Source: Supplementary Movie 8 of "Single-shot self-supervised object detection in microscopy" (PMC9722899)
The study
The authors develop LodeSTAR, a neural network trained on a single unlabelled image to locate microscopic objects, and test it on simulated and real images. In holography they also use it to estimate particle polarizability.

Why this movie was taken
It is the test on living cells. SH-SY5Y human neuroblastoma cells were incubated for 4 h with green-fluorescent polystyrene beads (225 nm radius), washed, and imaged at 37 °C with a 40× objective. The single panel is the imaginary part of an off-axis hologram, in grey-blue; the stage was shifted 1.1 µm about every 4 s and offset frames were subtracted to reduce background. Circles are LodeSTAR detections: orange, matched to a signal in a simultaneous fluorescence channel (not shown) and classed as polystyrene; blue, not fluorescent and classed as the cells' own particles. Detections that could not be linked over at least 40 frames were discarded in the analysis. Acquisition was at 3 frames per second; the time between movie frames is not stated. No clock or scale bar.

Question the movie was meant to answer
Where are the two classes of particle relative to the cells, and how do they and the cells move over time?

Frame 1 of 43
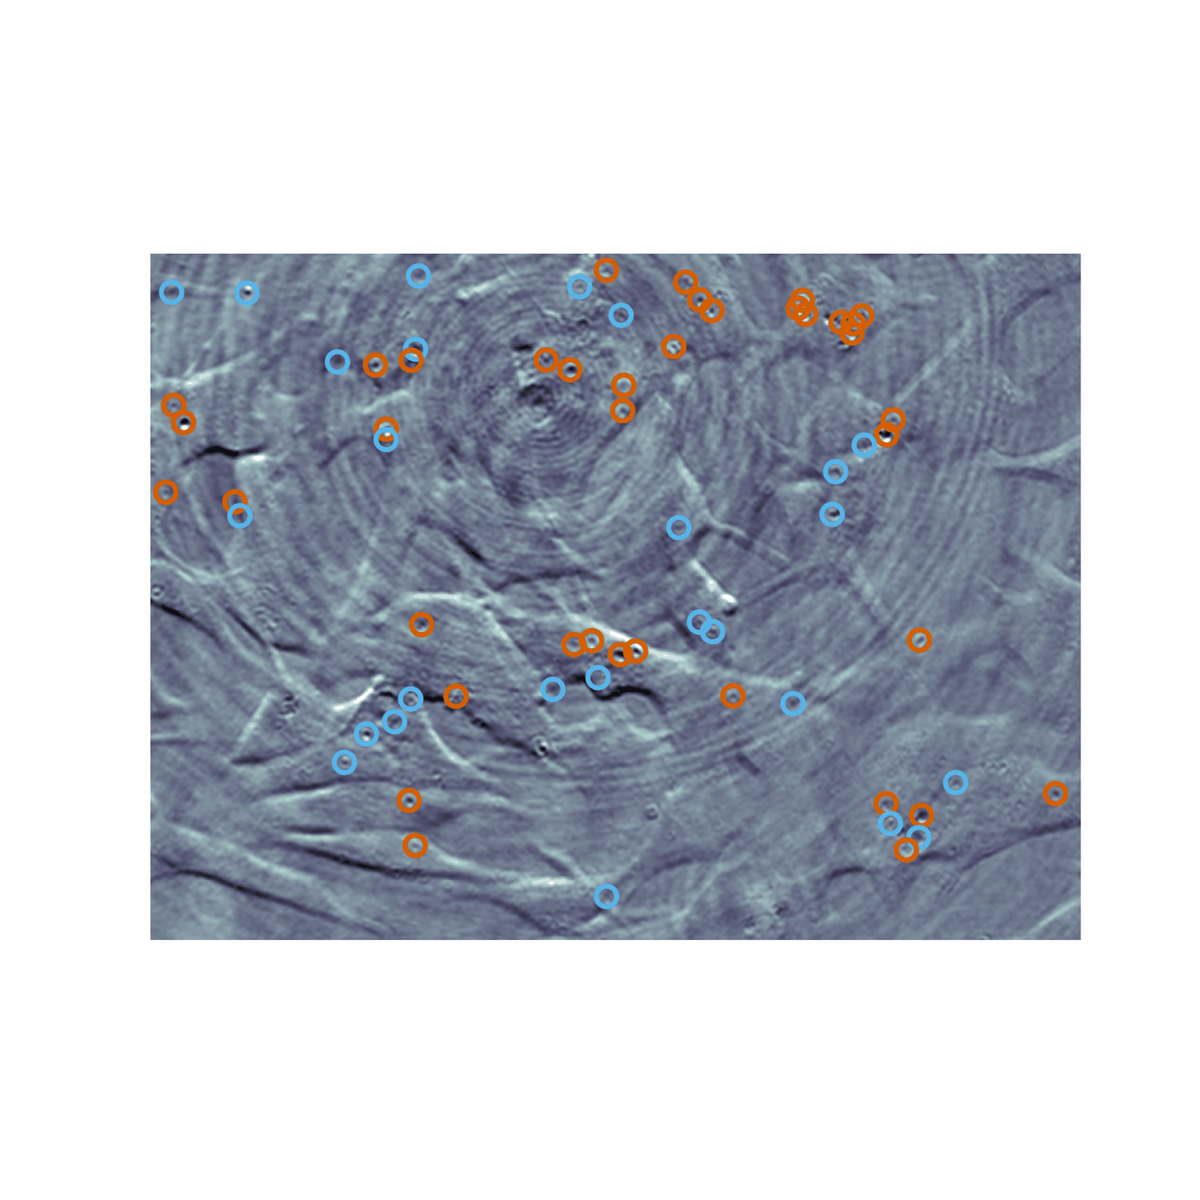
These are SH-SY5Y neuroblastoma cells, adherent and neuron-like, that have had 4 h to take up 225 nm-radius polystyrene beads. Such cells generally internalise particles of this size by macropinocytosis or phagocytosis-like uptake, then carry them in endosomes and lysosomes that motors move along microtubules, with pauses and confined jiggling in crowded cytoplasm. The cells' own particles are probably lysosomes, lipid droplets or other dense vesicles, visible because they refract light more than cytosol does. The experiment asks whether beads and native particles share locations and movements while the cells themselves shift.

At the start the cells are well spread and tightly packed, with long, tapering margins and thin processes that cross or abut, so individual outlines are hard to assign. About 40 detections are classed as polystyrene and 25 as native. Beads already gather in groups, including two tight clusters and a row beneath a long cell margin, as would be expected if several share a vesicle or a region of one cell. Native particles form a short file near a cell edge, perhaps along a process, and mix with beads in another group. Washing argues against many loose beads, but this projection cannot separate internalised from surface-bound ones, and one frame cannot show transport. The broad concentric rings are interference, not cell structure.

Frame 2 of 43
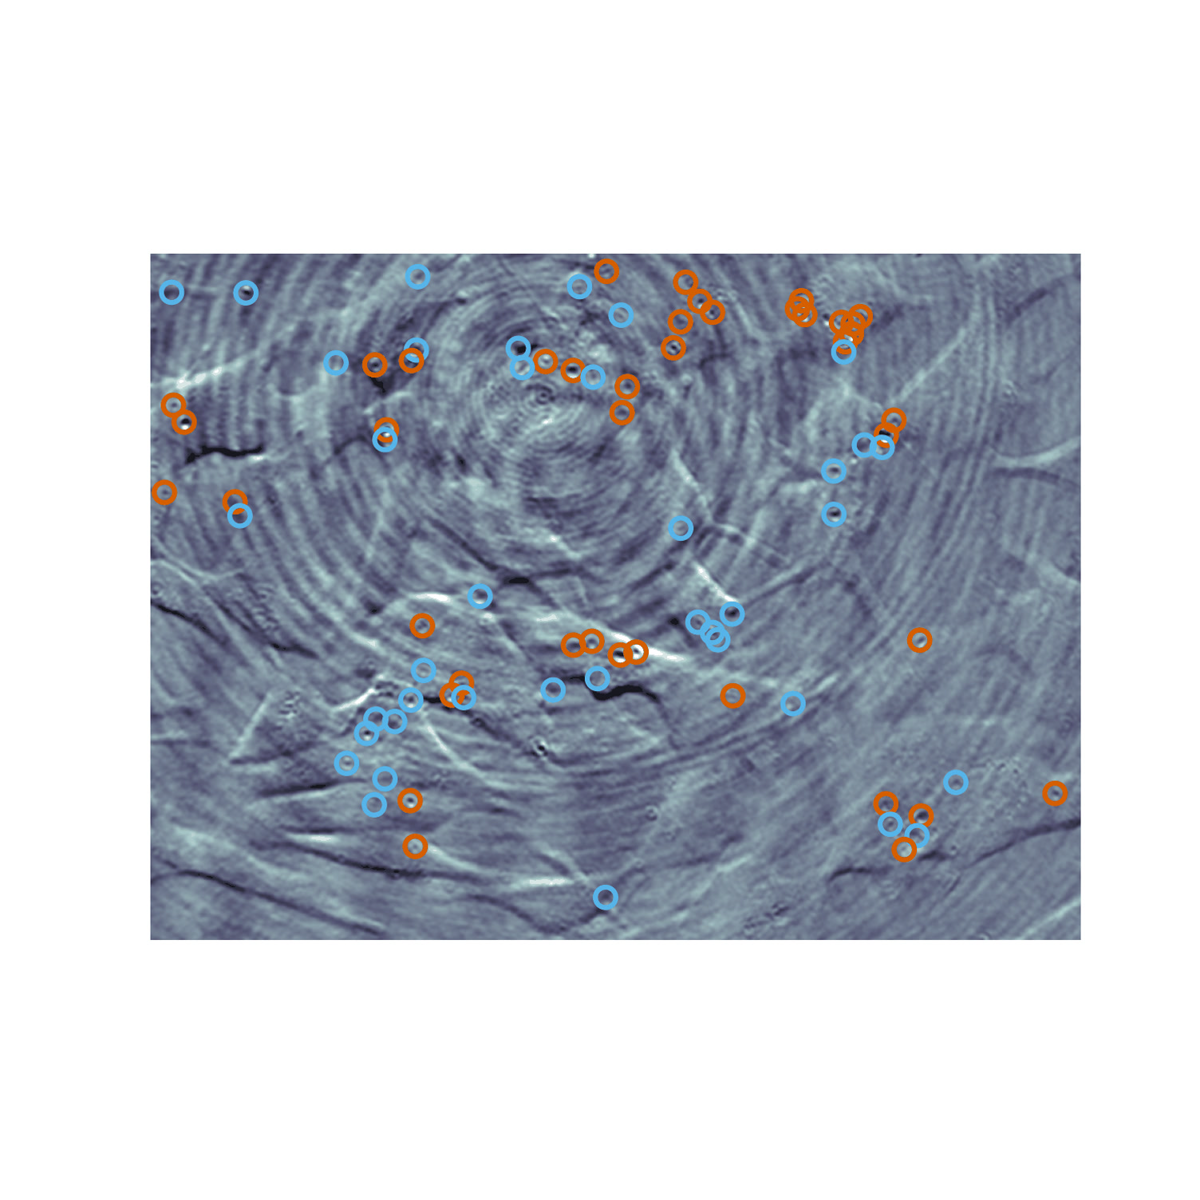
Most particles of both classes are held nearly in place over this interval. Beads in the two tight clusters and in the row under the long cell margin keep their spacing, and the cell margins barely shift. This fits cargo confined by crowded cytoplasm, tethered to the cytoskeleton or paused between motor-driven runs, although beads stuck to the cell surface could look equally still. A few beads near the upper cells shift by less than a marker's width, too little to tell transport from jiggling or localisation error.

Native detections rise from about 26 to 39, while beads rise only from about 39 to 42. The cells have probably not made that many vesicles. Marks are gained but none is lost, which is what the retention rule should produce: a particle whose track is cut off by the start of the recording is too short to be kept, so only gains can show at first. Some organelles may also have come into focus or gained contrast. Several new native marks join the file near the cell edge, strengthening the idea that organelles concentrate there. Beside it, one marked bead becomes two beads and a native particle, close enough to share a neighbourhood but not proof of a shared vesicle.

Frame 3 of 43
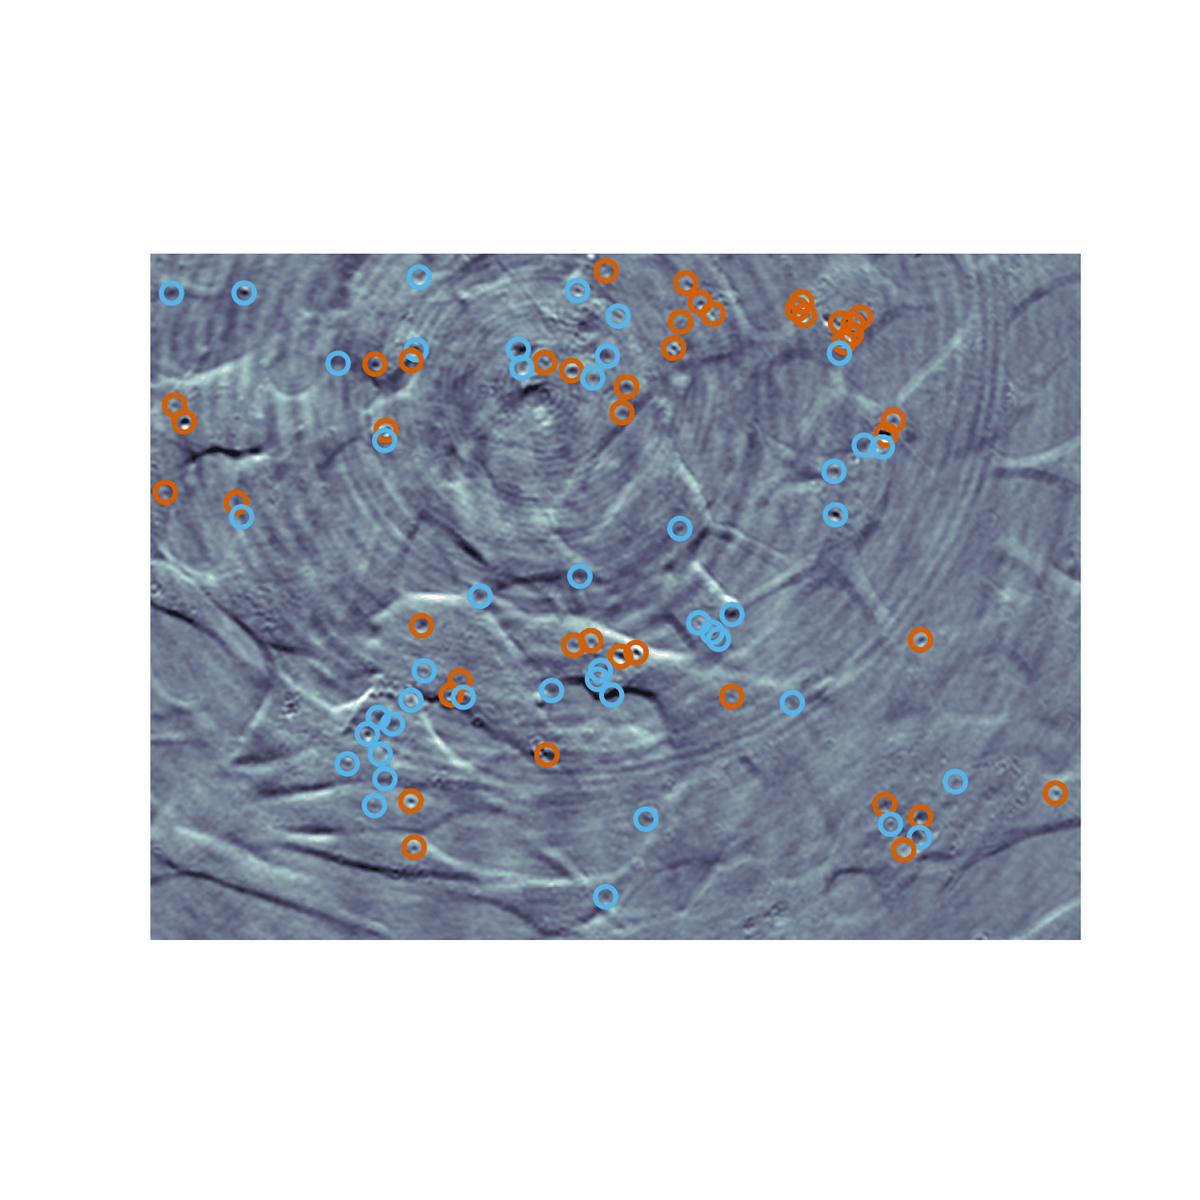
The cells still hold most cargo in place: the bead clusters and the row under the long cell margin keep their spacing, and both margins and processes stay put. Continued confinement or tethering explains this better than sustained transport, although surface attachment remains possible. A few native particles near the upper cells shift slightly while nearby beads barely move. Small, less burdened organelles might be more mobile, but the steps are too close to localisation error to establish that.

Native detections rise again, from about 39 to 45, including a small group beside the dark cell margin below the bead row. These are probably existing vesicles becoming detectable. The one clearly new bead mark supports caution about counts: a dense particle was already visible almost there, unmarked, along another cell margin. It lies slightly further along now, perhaps a short displacement. The cell outlines look crisper because the interference rings have weakened, not because processes have grown.

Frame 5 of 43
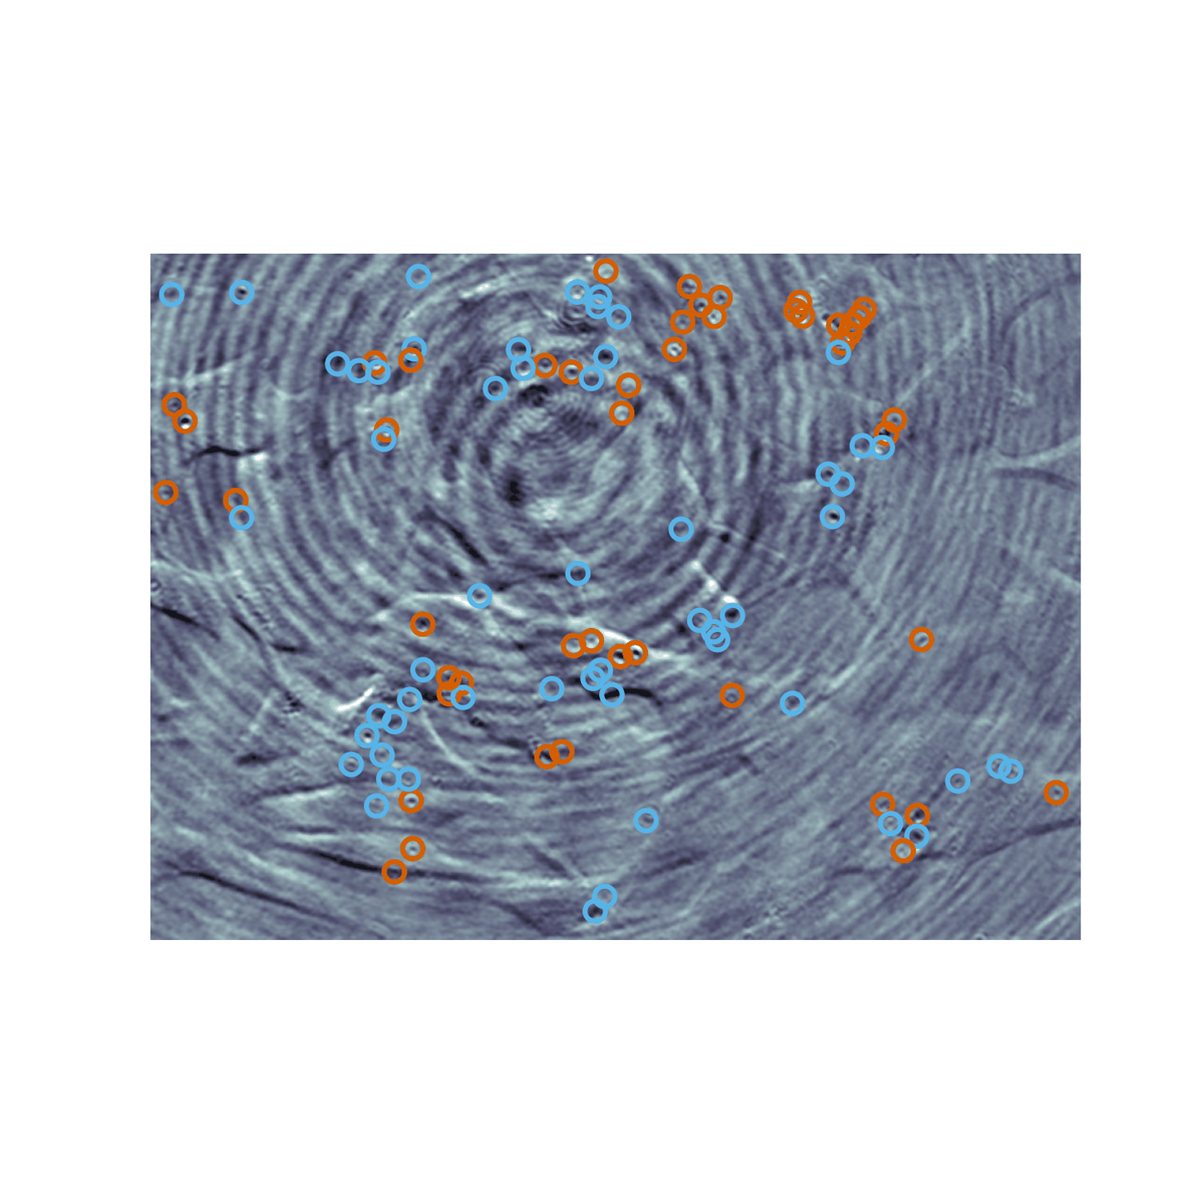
The cells still keep most of their particles confined: the bead row under the long cell margin, the native file at the cell edge and the mixed group near the lower dark margin all hold their arrangement, as do the cell edges. In the upper-right bead file, though, three beads have shifted together toward the central cells, by about a fifth of a marker's width since the first frame. A shared step suits movement of the surrounding cytoplasm or cell body better than separate jiggling, but it is still small. Elsewhere no particle makes a clear directed run, so confinement or tethering remains likeliest, though surface-bound beads would also look this still.

Beads now resolve as close companions in several places. A lone bead below the lower dark margin became a pair, and a two-bead group nearby became three; both arrangements persist with little relative movement. These are probably neighbours already present, perhaps sharing a vesicle, rather than fresh uptake, since the cells were washed.

Native marks climb to about 55, including two beside an upper-left bead and two near the far lower group. Many appear just as strong interference rings return, so they are weak evidence for new or relocated organelles.

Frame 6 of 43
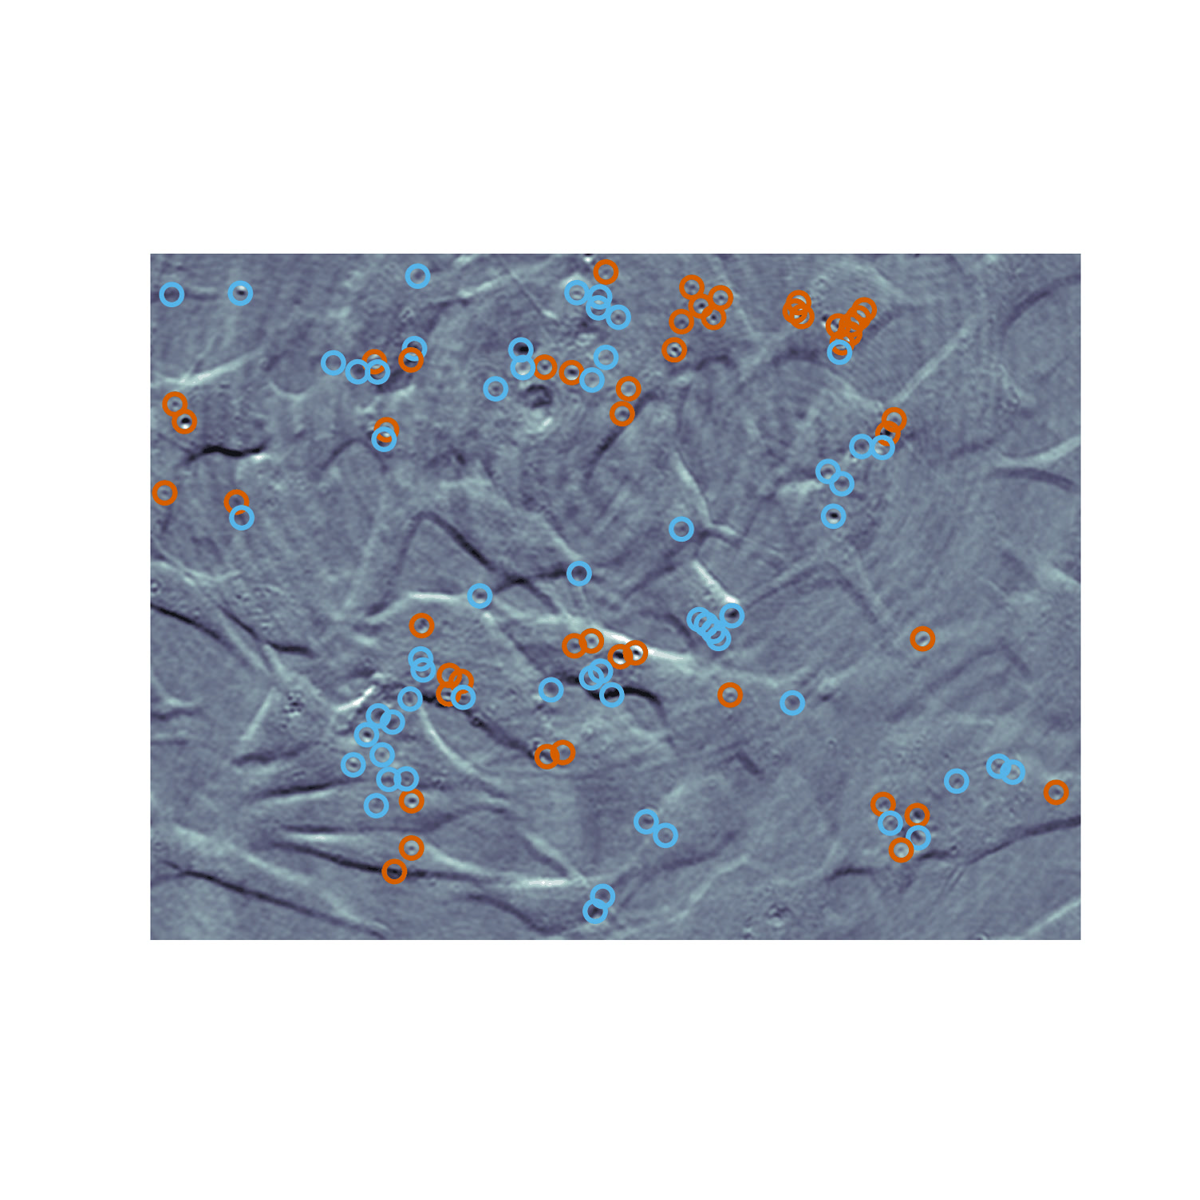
The cells still hold nearly all their cargo in place, and no bead or organelle makes a directed run. The bead row under the long margin and both tight bead clusters keep their spacing. The outermost native particle in the upper-left group shifts slightly away from its neighbours, but one step this small could be jiggling or localisation error.

With the interference rings largely gone, essentially all of the native marks from the last frame persist at the same places in the cells, many on distinct dense spots. That corrects my earlier doubt: most are probably real vesicles or granules, though their identity remains unknown. Three more native marks appear, each beside an existing one, including one in a short file near a bright cell edge; bead marks are unchanged. Clustered, stationary organelles fit a crowded or tethered pool better than long-range delivery. Unmarked granules elsewhere in the cells show that the marks undercount their contents.

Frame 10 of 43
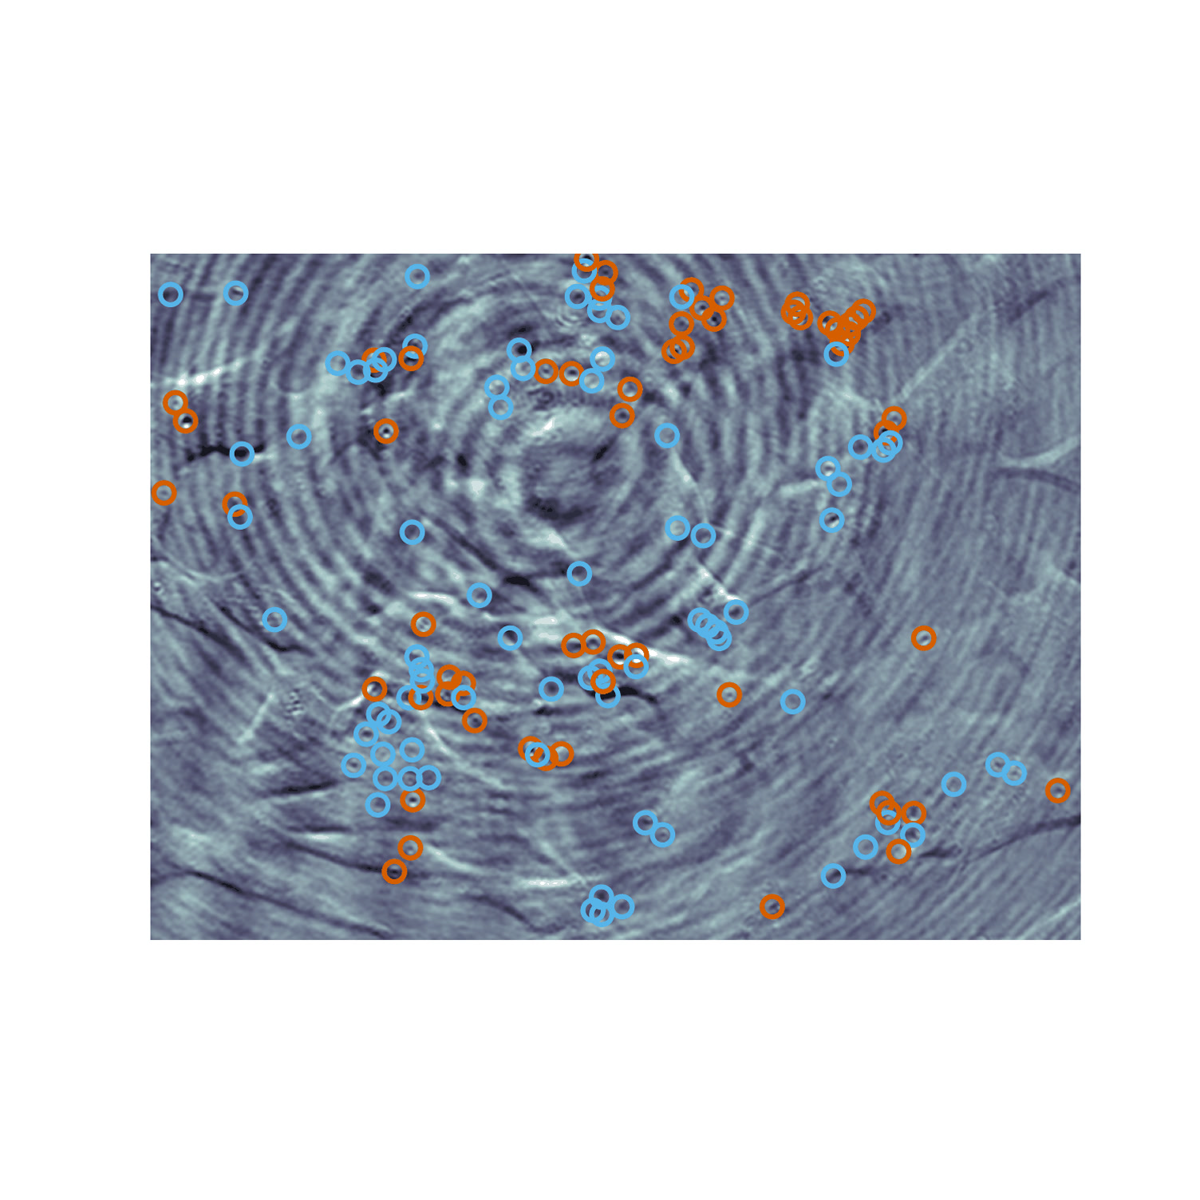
The cells keep much of their cargo local, but the upper cells' contents are now visibly creeping. The upper-right bead file has moved together toward the central cells by about a third of a marker's width since the first frame, and most beads and native particles in those upper cells shift the same way while the rest of the field, taken together, does not. A shared direction suggests that cytoplasm or a cell body carries them along. A lone native particle in the far upper-left has crept steadily by about 0.4 of a marker's width. The bead row under the long margin and the native file at the cell edge hold their arrangement.

One process also changes. At the branch point just above the bright-tipped process, a short thick arm still present at the previous note is gone, leaving a thin filament. The views on either side of the change are almost free of rings, so the arm probably thinned, withdrew or left focus.

Marks rise by about nine beads and twenty native particles, several away from the clusters and many staying put. Since almost no mark has yet ended, discarding short tracks probably drives much of this rise. At the lower dark margin, the bead pair becomes a trio beside a dense granule already visible there, favouring missed beads over new uptake. A bead mark also joins the native group below the bead row; such overlap could mean a shared compartment, stacked vesicles or ambiguous classification.

